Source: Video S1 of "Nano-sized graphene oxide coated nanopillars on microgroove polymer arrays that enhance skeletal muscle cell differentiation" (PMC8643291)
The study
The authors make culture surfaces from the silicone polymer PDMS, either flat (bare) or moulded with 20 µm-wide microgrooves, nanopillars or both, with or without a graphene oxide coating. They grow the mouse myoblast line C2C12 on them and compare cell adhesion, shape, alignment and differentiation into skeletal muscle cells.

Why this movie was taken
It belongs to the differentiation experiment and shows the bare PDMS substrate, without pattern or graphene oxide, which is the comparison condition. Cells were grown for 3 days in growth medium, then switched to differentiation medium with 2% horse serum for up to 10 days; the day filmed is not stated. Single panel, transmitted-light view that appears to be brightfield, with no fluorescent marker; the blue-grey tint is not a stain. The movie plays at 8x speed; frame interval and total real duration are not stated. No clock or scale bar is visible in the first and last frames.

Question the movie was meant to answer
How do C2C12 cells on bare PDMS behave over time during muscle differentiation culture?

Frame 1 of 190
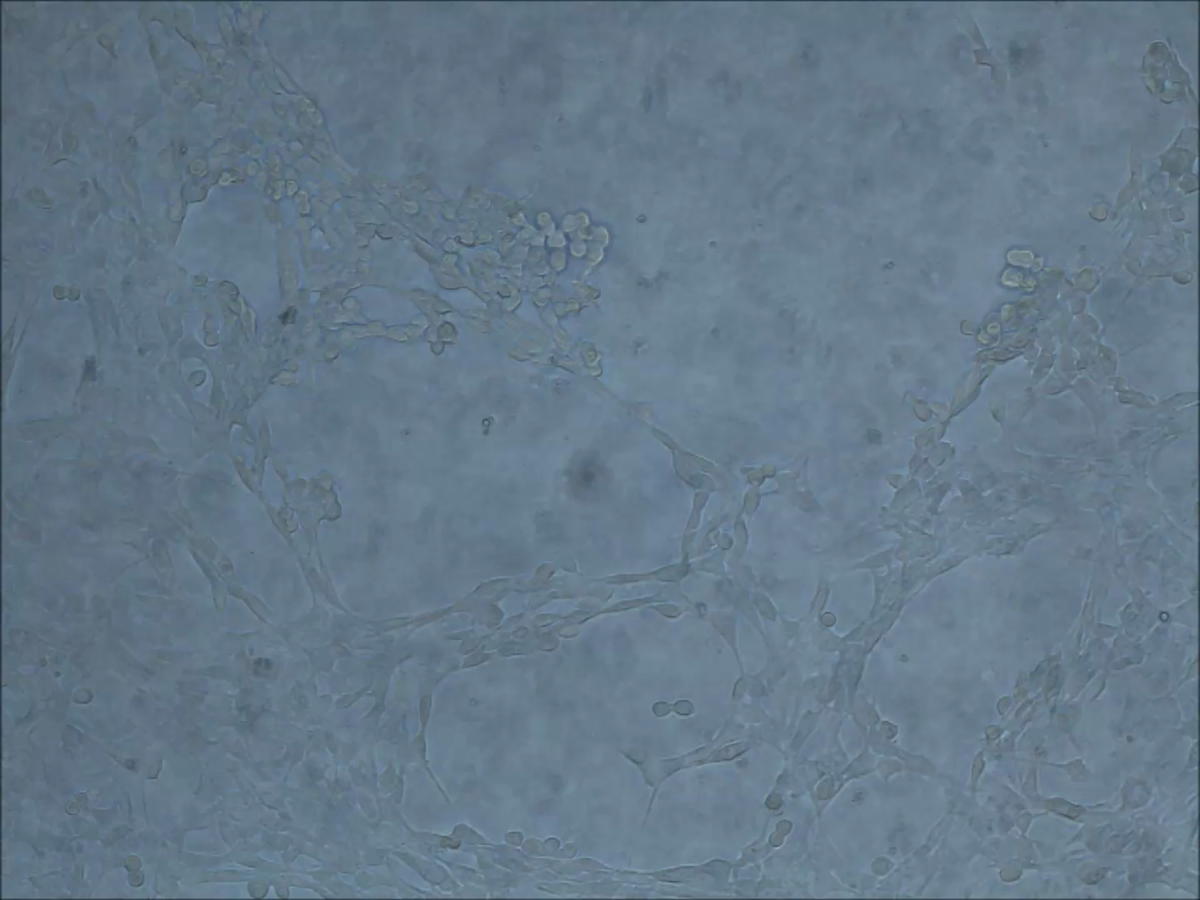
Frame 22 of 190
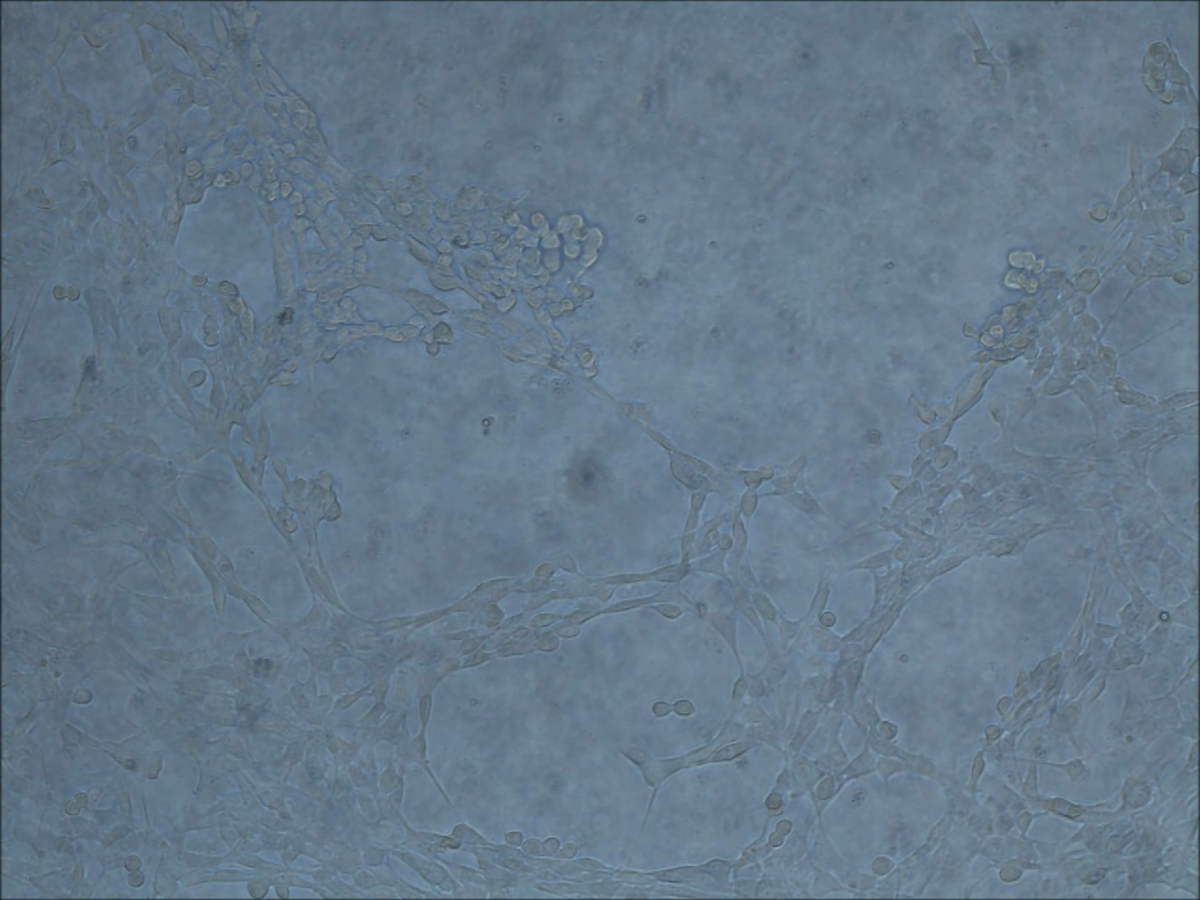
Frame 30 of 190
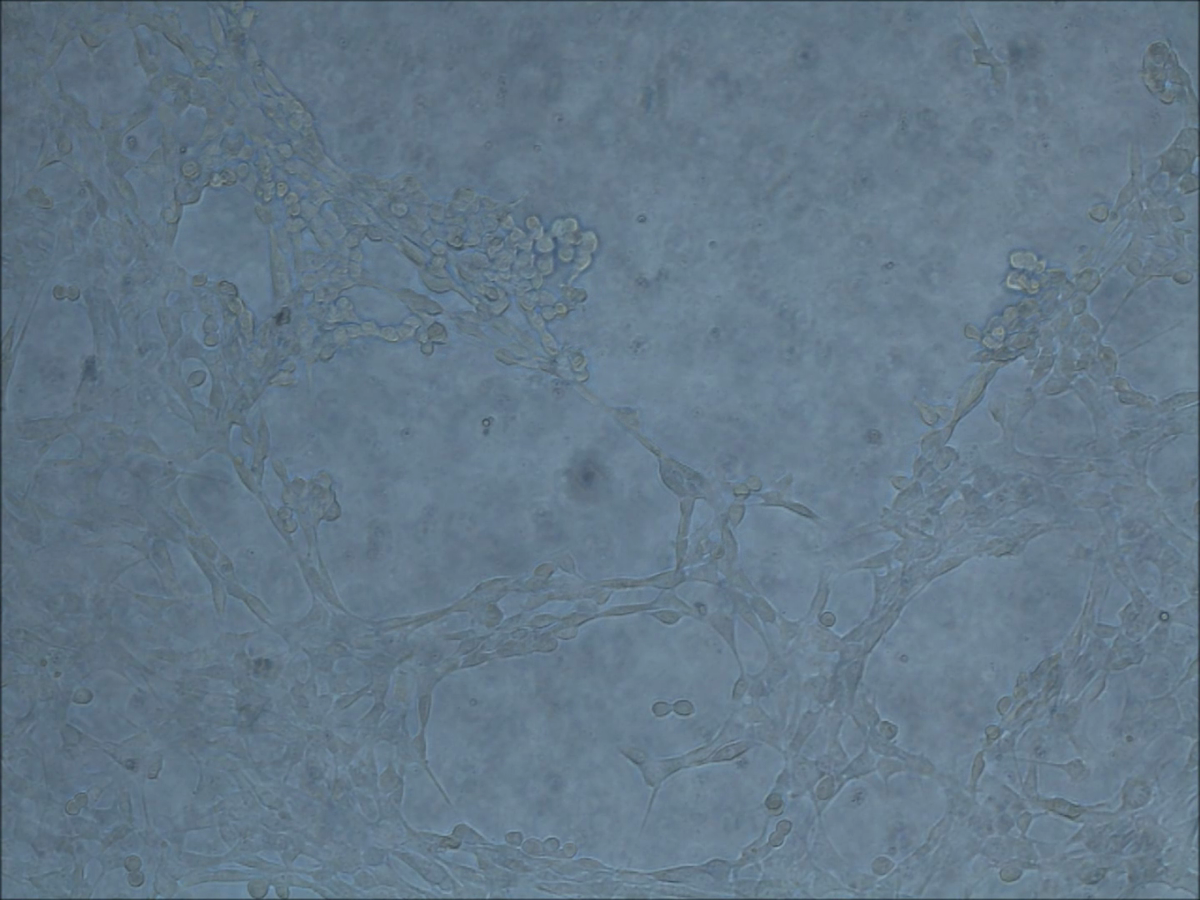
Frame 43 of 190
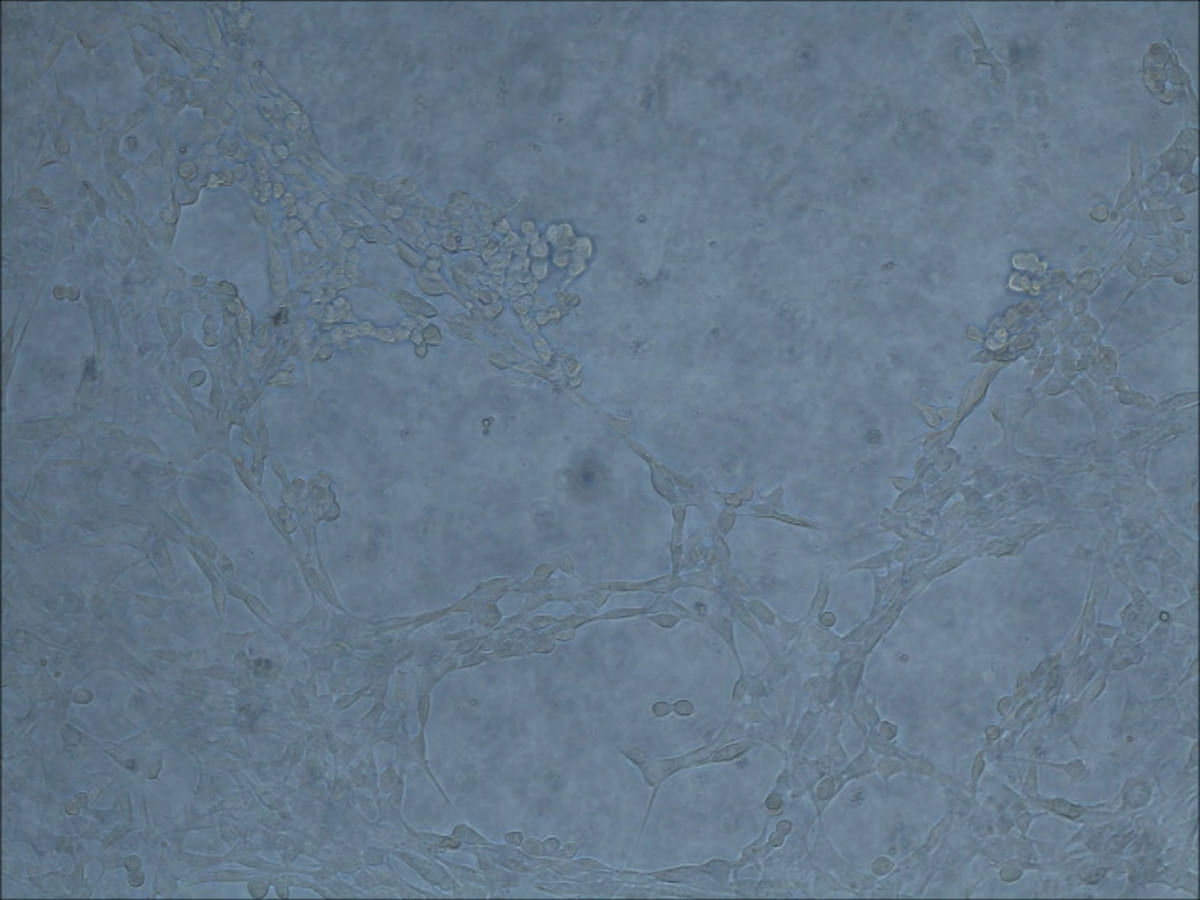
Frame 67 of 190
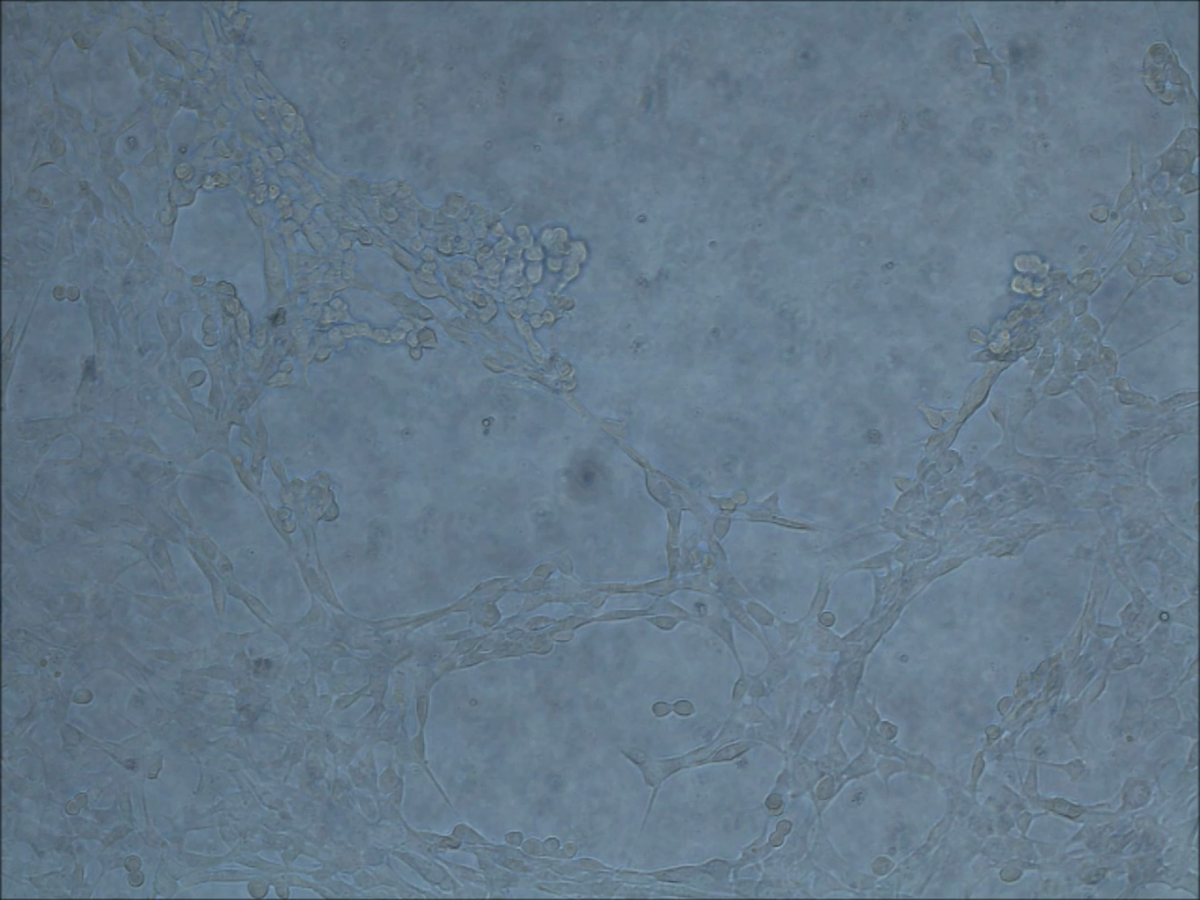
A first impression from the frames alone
The upper sheet seems to compact internally, with displacement growing toward its free edge, while the thin strand is only carried along. Seen in frames: comparing the first and last close-ups by eye, the dark particle at the sheet's far margin shifts least, the end of the beaded chain more, and the knot and triangular cell most, all in about the same direction. The knot-to-triangle distance barely changes. Inference: the sheet is shortening across its width, so much of the pull on the junction may be made inside the sheet by actomyosin, with the strand acting as a passive tow cable. This refines the notes, which describe the sheet as sliding as one unit. A contracting layer and a layer being pulled off from outside give different gradients, so this bears on what bare PDMS does to the culture. The dark particle may sit on the substrate or move only partly with the cells.

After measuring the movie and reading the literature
Peeling muscle-cell sheet shrinks, mostly steadily, partly jerkily
In one view of mouse muscle precursor cells coming off bare silicone, one cell sheet shortens by about a fifth along its direction of travel, mostly steadily but also in four sudden jumps in which the free end moves most.

What cannot be settled comes first. There is one movie, one sheet, no inhibitor, no force read-out, no time scale and no focus stack, so neither actomyosin nor elastic recoil is tested.

The observation holds. Valid fixed debris and a still-attached doublet move at most 1.5 px, while the upper sheet moves left and down by amounts that grow away from its far margin: 27 px at the dark particle, 63 at the chain end, 71-83 in the grape-like cluster, 89 at the knot and 115 at the triangular cell. Motion rises in all 10 bins across the sheet without the particle, which is itself carried with its neighbours. The sheet shortens 20% along its direction of travel and loses 19% of projected area; most of this is in the left and middle parts, while the grape end moves nearly as a block. Two other patches in the same field compact too.

The interpretation is partly supported. Internal shortening is real and mostly steady: 30.2 of 42.5 px accrue outside jumps, and area falls in 7 of 7 phases. But 'passive tow cable' is too simple. The strand lengthens 4% and moves mainly sideways. In frames 1-18 its far end lags the sheet in 6 of 6 windows, and in the first jump the lower junction moves as far as the triangular cell.

Four jumps stand above a preset threshold. In 4 of 4 the free end moves most and the proximal margin least; the right cluster does not share them, so they are not frame-timing faults. I first read them as repeated release of distal holds. The counts limit that. A bridge is seen to part in 1 of 4 (frames 152-153), near the end of a jump that began at about frame 142. Distal lag is clear only in the first period; over 55 non-jump windows the triangle lags in 13 and leads in 26. The strand does not shorten in jumps, and no delay between junction and sheet is resolved. Release as trigger is a guess.

The source paper names the movie detachment and, by citation, blames contractility exceeding adhesion; none of its five figures measures sheet motion, and Fig. S9 was unavailable. In the nearest paper opened, fibroblast sheets peel from PDMS, shrink, stall at pinned cells and still contract with Y27632 (PMC13274700). What remains new is the strain map and jump count for one C2C12 sheet: a new case of a known kind. Cutting a bridge by laser with and without blebbistatin, with time stamps and focus stacks, would decide the cause.

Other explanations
1. First reader's reading: internal actomyosin contraction with a passive tow strand (20% as a full account). For: 71% of shortening is outside jumps; strand length nearly constant in jumps. Against 'passive': far end lags in 6 of 6 windows of frames 1-18; motion is mainly across the strand; in the first jump at 2-frame steps the lower junction moves as far as the triangle (7.0 vs 6.6 px), so the junction is not moved only through the strand. Actomyosin is untested.

2. Sheet pulled as one unit from the upper left (5%). For: frames 1-19, upper-left, sheet_L, middle and grape move 4.0-4.7 px. Against: total motion lowest proximally, highest distally.

3. Fixed particle, drift or tracking error (<2%): excluded by checks.

4. Frame-timing faults make the jumps (about 3%). For: near-duplicate frames and keyframe spikes. Against: hole corner and right cluster do not share them. Frozen frames limit timing to 2-3 frames.

5. Out-of-plane lifting or folding: not excluded as part of the 20%.

6. Closing of gaps between bundles: may contribute. Stretch 1.01 at 60 deg, 0.80 at 150 deg; cell axis in the middle bundle about 20-30 deg, weakly ordered, so no claim about cell direction.

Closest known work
Nearest, opened: PMC13274700. Dense NIH-3T3 sheets peel from PDMS over minutes and contract; peeling 'gets stalled' where cells are pinned; Y27632 and other drugs block neither peeling nor contraction, and active contraction's share is left open. Same: spontaneous peeling, shrinkage, pinning. Different: fibroblasts, whole trimmed slabs, mainly final sizes; contraction greatest along the cells. Left as new here: a displacement and strain map of one C2C12 sheet during peeling, with steady and jump parts counted.

PMC4924097 (opened): C2C12 delaminate from fibronectin-printed PDMS within about a week; no motion analysis in the passages read.

PMC4673458 (opened): marrow stromal cells aggregate and peel off PDMS; no kinematics in the passages read.

PMC6398478 (abstract only): contractile stress detaches epithelial monolayers in tubes.

PMC10366990 (abstract only): recoil after laser cut as a tension read-out.

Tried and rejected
Rejected: drift, fixed particle, frame timing. Withdrawn from my first draft: a repeated stick-and-release cycle and the bridge break as a 'natural tension cut'; the event test in a check did not support them. My earlier hand-picked windows (10 of 31, 68% of triangle path) overstated the jumps; the preset threshold gives 4 events and 41% of net triangle motion. No triangle-to-sheet delay found. Shortening along or across cells: undecided. First dense tracker timed out. Ten searches, several returning irrelevant materials papers, so absence in print is weak evidence.

